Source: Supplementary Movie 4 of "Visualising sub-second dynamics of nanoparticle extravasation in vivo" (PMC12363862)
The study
The authors use lanthanide-based upconversion nanoparticles as contrast agents and track single particles by wide-field imaging at 20 frames per second, to study how particles leave blood vessels. Most of the work is in live zebrafish larvae; this movie is not.

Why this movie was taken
It belongs to the in vitro tests of single-particle tracking. Human brain capillary endothelial cells are cultured in the apical chamber of a microfluidic chip, which is connected to a basolateral chamber by slits. Magenta is upconversion nanoparticle emission; the grey background shows the cells and chip (its imaging mode is not stated in the available text). Single panel. The clock at the top runs from 00:00.05 to 01:14.35, read here as minutes:seconds. Part of the recording was skipped where the particle of interest moved very little, so the clock may jump. A white arrow, when present, marks a location of interest. Scale bar 20 µm. The nanoparticle coating and dose in this test are not given in the available text.

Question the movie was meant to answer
How do individual nanoparticles move over time in this cell-lined chip, and where do they go relative to the chambers and slits?

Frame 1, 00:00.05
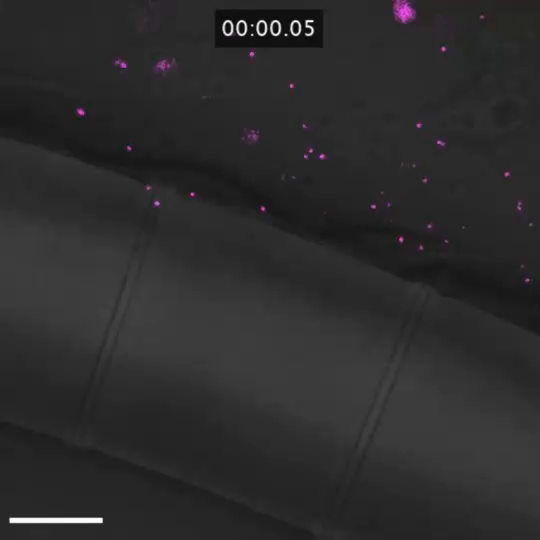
Human brain capillary endothelial cells normally line the blood side of the blood-brain barrier, where tight junctions limit passage between cells and vesicle traffic through them is low. In this chip they grow in an apical chamber standing in for the vessel lumen, and the basolateral chamber stands in for the tissue side. A particle can reach it only through narrow slits in the dividing wall, after getting past or through any cells covering the slit mouths. Tracking single nanoparticles tests whether each one diffuses freely, sticks to a cell, is carried inside one, or enters a slit.

At the start, the nanoparticles are almost all on one side of the wall, which I take to be the apical chamber because faint cell-like texture and a dark contour, probably a cell margin, lie there too. Two slits, each roughly 55 µm long, cross the wall; their shafts and the visible part of the far chamber hold no clear emission. Two particles already sit at the mouth of one slit, and others lie along the wall nearby. Compact spots are probably single particles or small clusters in focus, while the broad speckled patches may be aggregates or particles out of focus. One frame cannot show which are bound, internalised or free, nor whether the endothelial layer is sealed.

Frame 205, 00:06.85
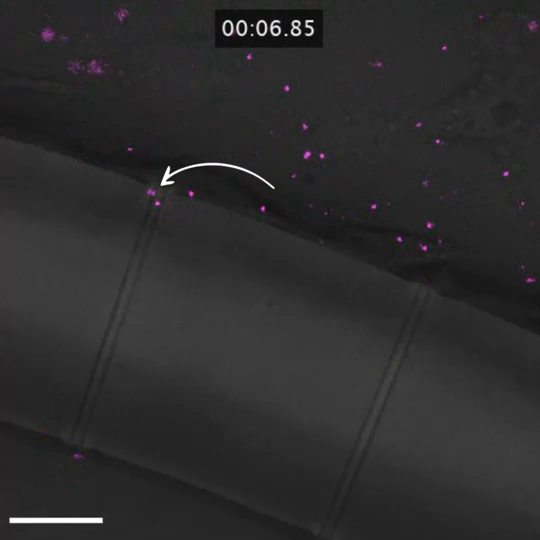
The nanoparticles behave as two populations: some are held nearly still, while others roam the medium. The lower particle at the slit mouth, two along the wall and several scattered over the cell-textured area keep almost the same positions for 6.8 s. This suggests attachment to the cells or chip surface, or uptake into cells. Other spots, including diffuse ones, relocate or vanish between views, as expected for particles drifting or diffusing through the fluid and the focal plane.

The upper particle at the mouth, next to the arrow, is intermediate. It shifts by only about 1 µm, dims, and later appears as a close pair, so either a second particle has joined it or one is jiggling in a tight space. Neither particle has advanced along the shaft.

Emission now also appears at the far end of this slit. It was seen beside the exit about 1 s earlier and nothing was seen in the shaft, so it was probably already in the basolateral chamber; this does not demonstrate a crossing.

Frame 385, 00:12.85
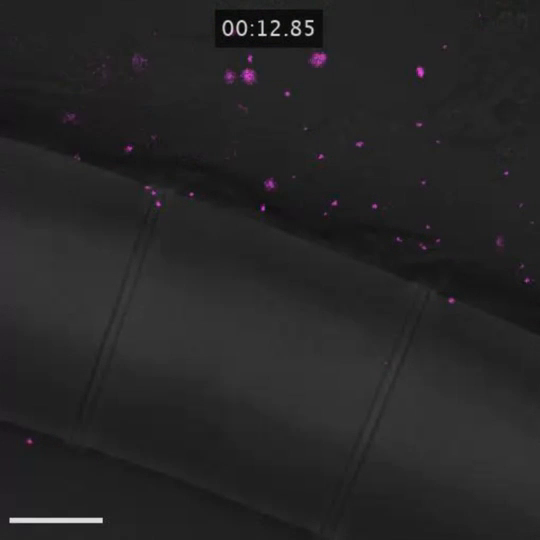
The particle next to the slit mouth now resolves into two, which supports the earlier idea of a pair. They stay close together for about 4 s, then separate to nearly 2 µm as the outer one shifts along the wall, away from the opening. The lower particle at the mouth and the two on the wall stay put. None of the three at the mouth enters the shaft, so all are probably restrained, by adhesion to the wall or by cell material over the mouth. Small jumps like this fit a loose tether or local thermal motion better than directed transport.

Elsewhere the medium stays mobile and slowly flows. The steps of free apical particles over these 6 s average about 9 µm/s along the chamber toward the first slit's side, with no average drift across it, while individual particles still wander both ways. The held particles exclude stage drift. A pressure difference along the chip is a likely cause, but it is not seen. A particle carried in along the wall from beyond the second slit has lingered near that slit's mouth for about 1 s. Beyond the first slit, a basolateral particle, if it is a single one, wanders past the exit and reverses direction, as in free diffusion. Its origin remains unknown. The general dimming looks like an edit fade, so weaker spots need not mean lost particles.

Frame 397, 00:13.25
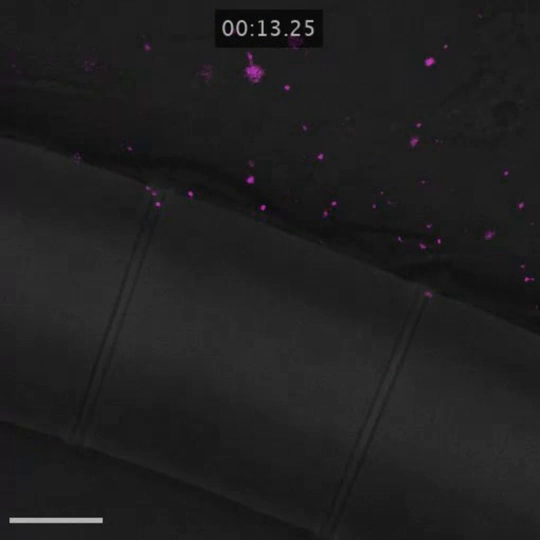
A nanoparticle that had lingered beside the second slit now reaches its mouth, so my earlier "settled" was too strong: it was only briefly held or resting near the wall. It moves about 5 µm along the wall in 0.4 s, in uneven steps but always toward the opening. That averages roughly 13 µm/s, well above the typical speed of about 1 µm/s for vesicles hauled by motor proteins, so it is probably moving through fluid outside the cells. Brownian motion of a small particle could cover this distance, and weak flow toward the slit could also help; one short track cannot separate them. The approach suggests that fluid reaches this opening without an obvious cell barrier, although a thin or out-of-focus cell could be missed. Entry into the shaft is not yet shown.

The three particles at the first slit stay in place, supporting restraint there. The basolateral particle disappears within 0.1 s, probably by leaving focus or the field.

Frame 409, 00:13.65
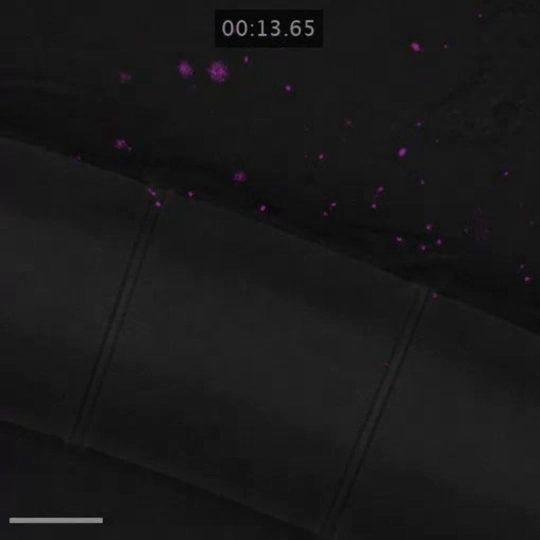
The nanoparticle at the second slit makes contact with the opening without entering. It shifts about 1.6 µm along the wall within 0.1 s, to the edge of the mouth away from the first slit, then holds there for 0.3 s. A brief pause against the wall or a cell edge is likely; lasting adhesion is not yet shown. A dim spot about 18 µm down this slit, at the shaft's edge, is not a new arrival: it has shown on and off at the same place since the first second. It is probably a particle already stuck to the shaft wall, so it does not demonstrate entry.

In the apical chamber, diffuse nanoparticles move up to 3 µm in 0.1 s. Several shift along the chamber toward the first slit's side in the last 0.2 s, consistent with weak flow added to Brownian motion. One first moves the opposite way, then reverses while its focus changes. The particles at the first slit barely move, ruling out stage drift and supporting their restraint.

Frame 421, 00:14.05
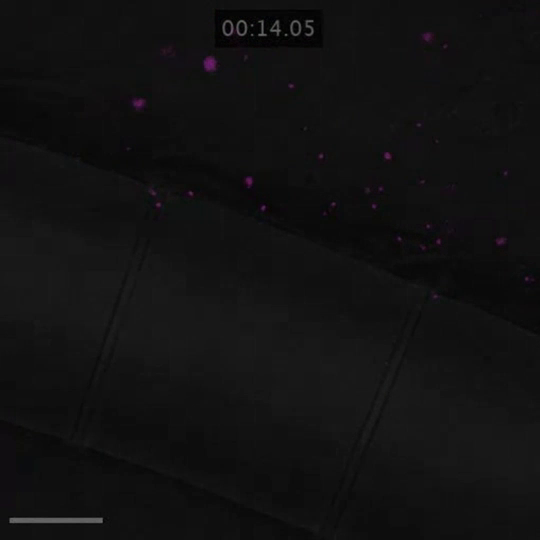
Over this short interval the mobile nanoparticles mostly diffuse, with no net drift along the chamber that these 0.4 s can resolve. One moves about 6 µm toward the wall, a neighbour about 5 µm away from it while fading, and others 2–3 µm either way along the chamber. The slow current seen over the preceding seconds need not have stopped: Brownian steps simply exceed it over a fraction of a second. Together these tracks suggest a diffusion coefficient near 10 µm²/s, which would fit objects tens of nanometres across in watery medium. The broad, changing spots are therefore more likely small particles out of focus than micrometre-sized aggregates, and they are probably outside the cells, since crowded cytoplasm and vesicles would slow them greatly.

The particle at the second slit stays at the mouth's edge, for about 0.7 s in total, while comparable particles roam micrometres. This strengthens the case for adhesion to wall or cell material, though not for uptake. The faint spot down that shaft stays put, so it shows no transit. The first slit's particles also remain held, and the renewed dimming is probably an edit fade.

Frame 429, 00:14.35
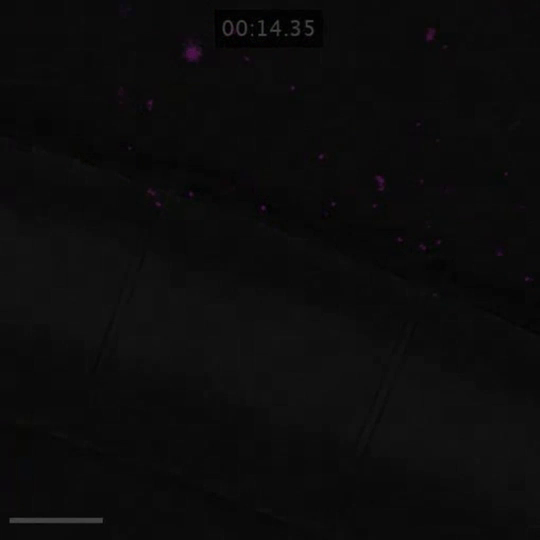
The free nanoparticles keep diffusing while the bound ones stay put, and no particle enters a slit. In the apical chamber, one irregular spot resolves into two particles that end about 6 µm apart within 0.3 s. They were probably separate particles overlapping in projection, although a breaking cluster is possible. Either way, they move independently, so Brownian motion outweighs the slow current over so short a time; it does not exclude that current. One sharpens as the other stays faint, as expected if they lie at different depths. A neighbouring particle moves one way, then about 4–5 µm back, while another goes about 6 µm toward the wall before slowing. A diffuse particle near the wall blurs and disappears, probably by leaving focus.

The particle at the second slit's mouth has now held for about 1 s, further supporting adhesion to the wall or cell material. At the first slit, the three particles keep their places. The clock dims too, confirming an edit fade, so fading at the second slit is not evidence of release or uptake.

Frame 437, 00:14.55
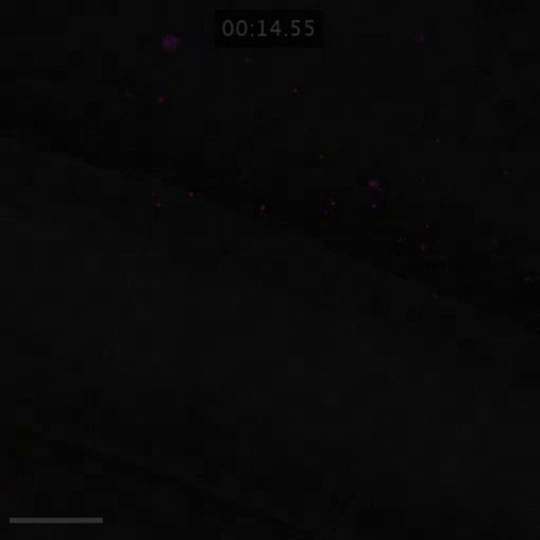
The same split between bound and free nanoparticles continues through these 0.2 s, and none is seen entering a slit. In the apical chamber, the largest diffuse particle shifts about 2 µm and then 3–4 µm along the chamber toward the first slit's side, while a neighbour about 13 µm away moves nearly 3 µm the opposite way. Opposite steps show that Brownian motion dominates over a tenth of a second, but the particles that can be followed step on average toward the first slit's side, so the slow current probably persists. Another irregular spot resolves into two and then looks like one diffuse spot, as expected for particles crossing in projection or changing depth.

At the first slit, the outer member of the close pair is no longer distinct after 0.1 s, while the inner one, the lower particle at the mouth and those along the wall hold their places. The outer one may have detached or left focus, but with the edit fade deepening, it may simply be too dim to see. The second slit's particle remains faintly visible at the mouth's edge, extending its hold to about 1.2 s. The shafts are now too dark to exclude a faint particle.

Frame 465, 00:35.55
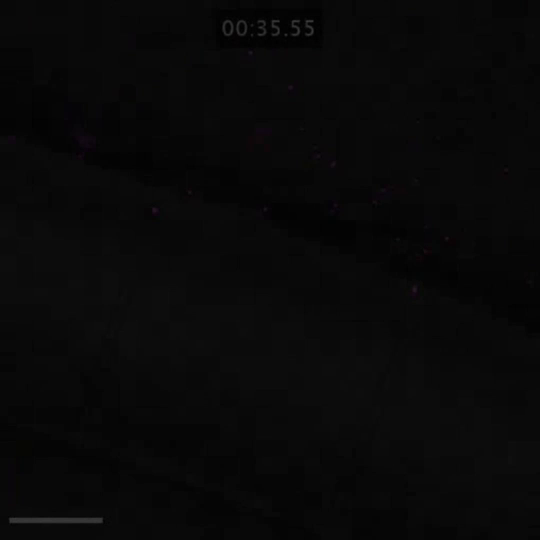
After a cut of about 20.6 s, the wall-bound nanoparticles are still held, but the groups at both slit mouths have changed. The two along the wall beside the first slit lie within about 0.7 µm of their earlier positions. That supports firm attachment to wall or cell material, or uptake, for some 35 s in total.

At the first slit, only one clear particle remains, about 1.5 µm nearer the shaft than the earlier lower one. If it is the same particle, it has crept inward within a loose tether or been let go and caught again. The close pair is not visible, through release, defocus or the fade.

A particle at the second slit lies about 4–5 µm from the earlier site, at or just inside the mouth. It may be the earlier one, in which case its adhesion was reversible, or a newcomer. Both mouth particles hold still for 0.2 s, while a diffuse one moves perhaps 6–7 µm toward the wall, so free diffusion continues. Passage down a slit is not shown.

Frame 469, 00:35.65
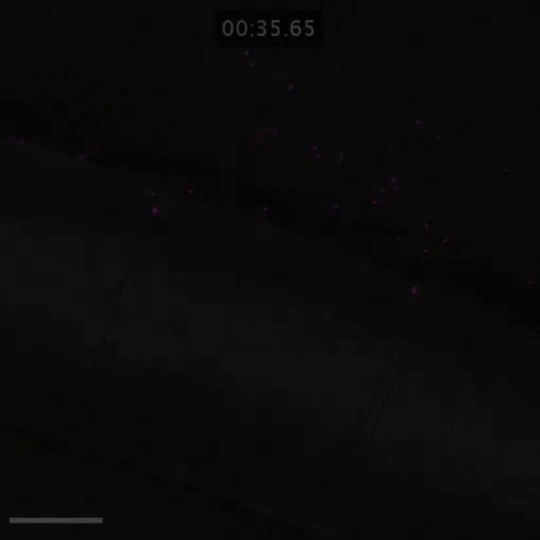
The bound nanoparticles stay anchored while the free ones keep moving, and none enters a slit. The particle at each mouth and the two along the wall beside the first slit shift by less than about 0.5 µm in 0.1 s, as expected if wall or cell material holds them.

A faint spot now emerges about 4 µm from the first slit's mouth particle, toward the apical chamber. The scene is fading back in, so this is probably a dim particle becoming detectable rather than an arrival. It may be what remains of the earlier close pair, so its absence in my last note should not be read as release.

Farther along the wall, a diffuse nanoparticle largely disappears beside a small spot that stays within about 1 µm, which fits a free particle leaving focus next to a held one. Several other apical spots appear, but the brightening prevents me from counting them as new particles.

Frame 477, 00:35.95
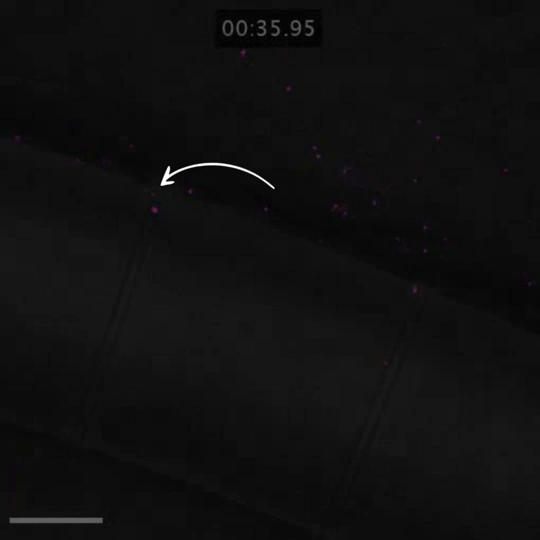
The nanoparticles held at the wall and slit mouths stay bound, and still none is seen travelling into or along a slit. Over 0.3 s, the particle at each mouth and the two on the wall between them stay within a fraction of a micrometre, while diffuse apical particles change position and focus, one overlapping a nearly still spot farther along the chamber. The curved arrow leads to the first slit's mouth, but no particle follows that route here.

As the scene fades back in, two faint spots about 1.7 µm apart show near the arrowhead. This spacing resembles the earlier close pair, so both members may still be held.

Emission also shows about 17 µm down the second slit, at the shaft's edge, close to the faint spot seen there 22 s ago. If it is the same object, it is probably a nanoparticle stuck to the shaft wall, making noise less likely. How it got there is unseen, and the mouth particle remains in place.

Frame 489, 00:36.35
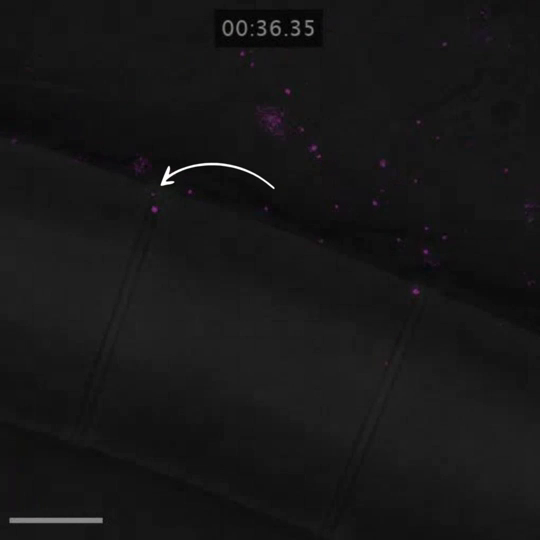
Free nanoparticles now come close to both slits, but none enters, and Brownian motion still explains most of their movement. A diffuse particle wanders about 7 µm along the wall toward the first slit in 0.4 s, roughly half of that in the last 0.1 s, and ends about 7 µm from its mouth. Another probably covers a similar distance in the opposite direction and ends beside a held spot near the second slit.

Deeper in the apical chamber, a larger diffuse signal appears about 11 µm from the previous one after 0.1 s. That is too far for a typical step at my earlier diffusion estimate, so a second particle entering focus is more likely than one fast particle, though a local current is possible.

The mouth and wall particles stay bound. Only one faint spot remains distinct by the arrowhead despite the brighter view, which weakens my pair interpretation. The spot in the second shaft is visible intermittently but does not move, which fits a dim particle stuck there.

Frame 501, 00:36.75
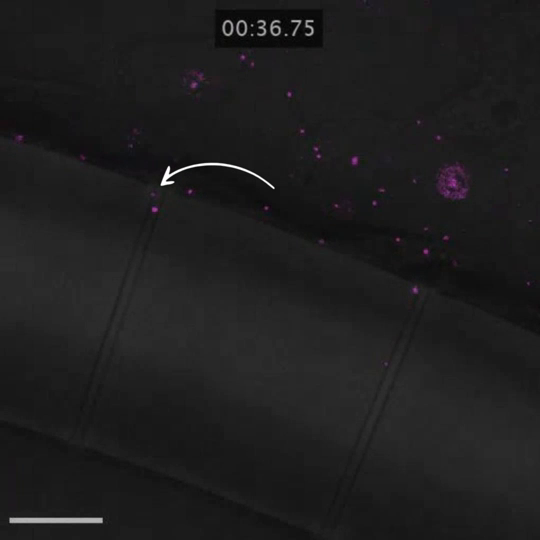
The current along the apical chamber now surges, carrying free nanoparticles parallel to the wall and toward the first slit's side. Two large diffuse particles, some 60 µm apart, each travel about 18 µm in 0.4 s. They cover roughly 5–7 µm per 0.1 s at first, then only about 2 µm. A third, farther from the wall, moves the same way before fading, and a sharper one drifts about 7 µm before turning back. Independent Brownian particles would rarely match direction and slowing like this, and the speed is several times the slow drift seen in the first seconds, so the 11 µm jump in the last note could be one particle carried by flow. The cause is unseen; a small pressure imbalance in the chip is possible.

The current does not deliver particles into the slits: the diffuse one near the first mouth moves at least 5 µm away instead. Particles at both mouths, on the wall and over the cells stay put, excluding stage drift and showing that their attachment withstands this flow. The spot in the second shaft also remains in place.

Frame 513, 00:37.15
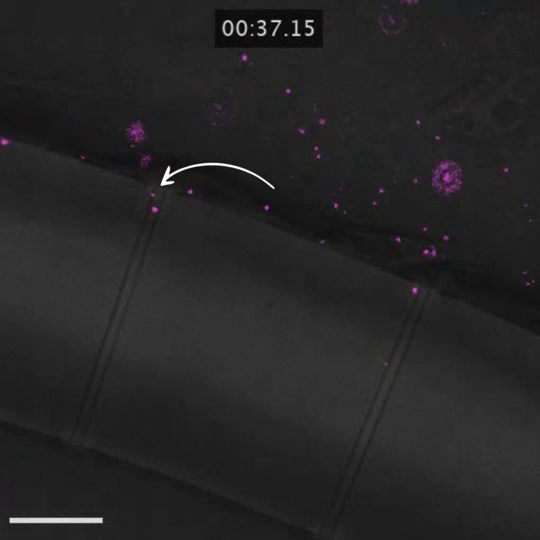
The current in the apical chamber has stalled, and the free nanoparticles return to unsynchronised wandering. The largest diffuse particle shifts about 2 µm with the earlier flow, then swings back, ending only 1–2 µm from where it began. The other particle that was swept along now travels about 8 µm the opposite way, toward the wall, while fading. A brief pressure imbalance that has relaxed would fit, though its source is unseen. The largest particle's concentric rings suggest a small emitter well out of focus, probably in fluid away from the cells.

Near the second slit, a mobile particle moves about 5 µm and ends within 2 µm of a held spot; contact or capture is not shown. Diffuse emission also appears about 7 µm from the first mouth, perhaps a particle coming into focus. The particles at both mouths, on the wall between them and in the second shaft stay put, so again no entry or passage is seen.

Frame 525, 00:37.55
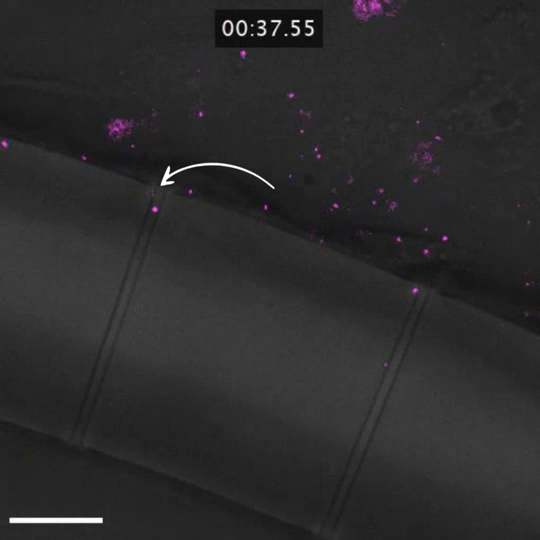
The free nanoparticles keep wandering through the apical medium and brush past held ones without being caught. Near the second slit, the mobile particle that had come close to a held spot seems to overlap it, and a spot then shows about 3 µm away before fading from view. If it is the same particle, the encounter lasted only about 0.2 s, so coming close is not enough for capture.

The largest diffuse particle first drifts 1–2 µm toward the wall, then turns away and covers about 5 µm in the last 0.1 s. Two other diffuse signals shift 4–6 µm toward the first slit's side, but one stops as the largest particle speeds up, so a weak renewed current is possible but unproven.

The main particle at each mouth and the two on the wall stay bound. The faint one by the arrowhead only blurs at the end, which does not establish release. The spot in the second shaft recurs at the same place, further supporting a stuck particle. No particle is seen entering a slit.

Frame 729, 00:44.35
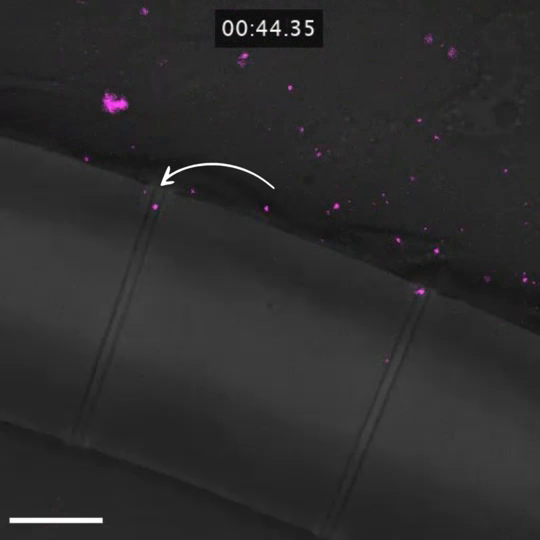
A nanoparticle resting at the first slit's mouth now steps inward. The companion by the arrowhead creeps from about 3 to 2 µm from the main mouth particle over several seconds. At about 00:43.2 it moves onto that particle within 0.3 s, and from then on it jiggles against or just beyond it, on the shaft side. Slow creep and then a quick hop fit a loose adhesion to wall or cell material that gives way and re-forms, although that material is not seen. A separate faint spot on the mouth's outer side, about 4 µm from the main particle, is sometimes visible together with the companion, so at least three particles rest here. The main particle and the two on the wall barely move, extending the wall pair's hold to about 44 s.

A particle along a cell-like contour near the second slit creeps about 2 µm, mostly within 2–3 s, then stops. This slow movement could be vesicle transport or loose surface attachment. The second mouth particle hops about 2 µm across its opening and back without entering.

Free apical particles keep changing position and focus, and their steps average about 5 µm/s toward the first slit's side, so the slow current continues. No particle appears along either shaft apart from the fixed spot in the second.

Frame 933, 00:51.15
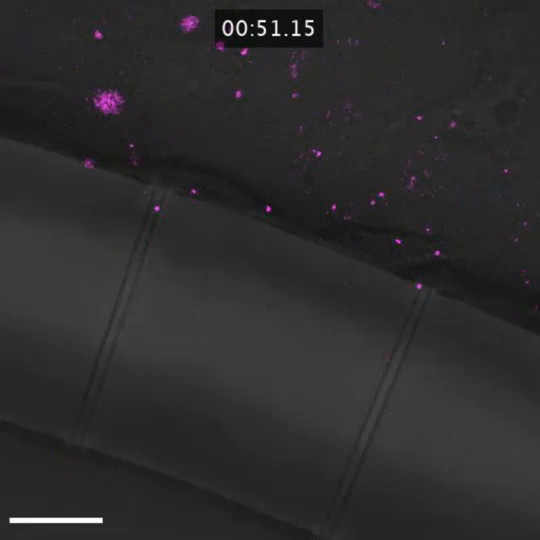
A nanoparticle is released from the first slit's mouth and enters the shaft, the first entry seen here. The companion that had moved inward stays within about 4 µm of the held mouth particle until 00:47.85. Over those roughly 4.5 s a free particle would typically spread about twice as far, so it was probably still loosely tethered. It is about 2 µm beyond the held particle at 47.95 s and 6 µm beyond it 0.1 s later. It then wanders back and forth 6–12 µm beyond it for the rest of the interval, in steps of up to about 2 µm per 0.1 s in both directions. That is diffusion through fluid; motor-driven cargo would not reverse so often. The release thus ends a stay at the mouth rather than a direct arrival from the apical medium, and what held the particle, wall or cell, is not shown.

The faint spot on the mouth's outer side shows again, separate from the entrant. A basolateral particle moves about near the exit before and just after the entry, so emission there is not evidence of crossing. The wall pair stays held. At the second slit, the bright mouth particle hops about 4 µm to the far edge of the opening for about 1.5 s and returns, leaving a dim spot behind at the near edge, so two particles are present.

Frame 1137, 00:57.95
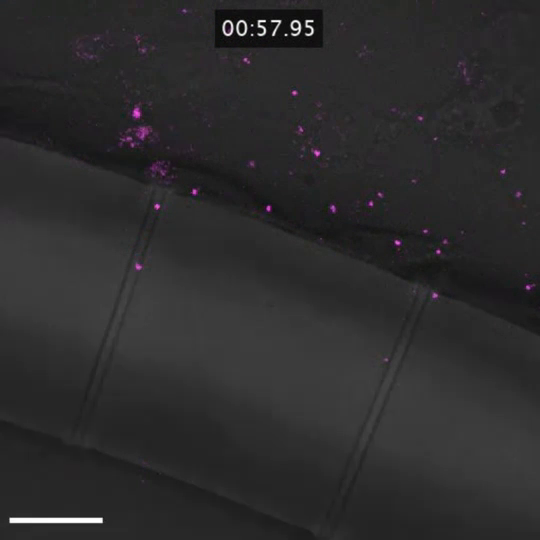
A nanoparticle diffuses back and forth inside the first slit and has not crossed it. It is the one that entered earlier, visible in the shaft almost without a break. It ranges between about 4 and 13 µm beyond the held mouth particle, approaching the mouth twice without leaving, and ends about 13 µm beyond it. Its steps suggest a diffusion coefficient near 8–10 µm²/s, close to that of free particles in the apical medium, so the shaft probably contains open fluid with little added drag. Over the 10 s since entry its net drift is not distinguishable from zero, although a weak inflow of 2–3 µm/s could hide beneath the Brownian motion. Such frequent reversals argue against motor-driven carriage.

At the second slit, the bright mouth particle hops across the opening to the edge farther from the first slit, about 4 µm away. It overshoots slightly along the wall and then holds there, while a dim particle remains at the near edge. This is reversible adhesion of one particle, with a second beside it.

The first slit's mouth particle, the wall pair and the second-shaft spot stay bound. In the apical chamber the slow current toward the first slit's side continues at about 8 µm/s. A diffuse particle ends over the first mouth, without shown entry.

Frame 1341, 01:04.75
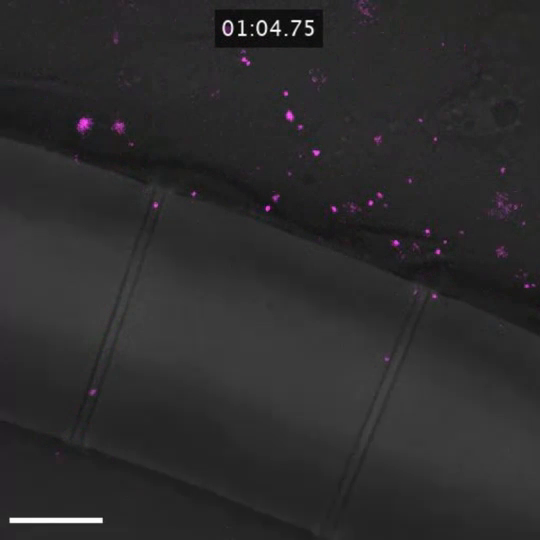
The nanoparticle in the first slit makes most of its way toward the basolateral chamber, going from about 13 to 43 µm beyond the held mouth particle in 6.8 s. It averages about 4 µm/s but still steps backward repeatedly. Pure diffusion near 10 µm²/s would typically give only about 12 µm in that time, so a weak inflow is probable, though one track cannot prove it. The mean speed alone would not exclude motors, since nanoparticle-labelled cargo in axons can run at 3–5 µm/s [PMC11785820], but the frequent reversals argue against them.

A second particle does not come from the apical side. It enters the shaft from the basolateral chamber at about 01:01.95, moves roughly 8 µm inward within 0.5 s and leaves again through the exit at about 01:03.5. It goes inward while the first particle moves outward, so any flow is too weak to stop a Brownian excursion. Their later steps toward the exit partly coincide, which hints at shared flow without establishing it.

The first mouth particle and wall pair stay held. The slow apical current persists at about 7 µm/s toward the first slit's side. At the second slit, the bright particle holds at the far edge and the dim one flickers at the near edge.

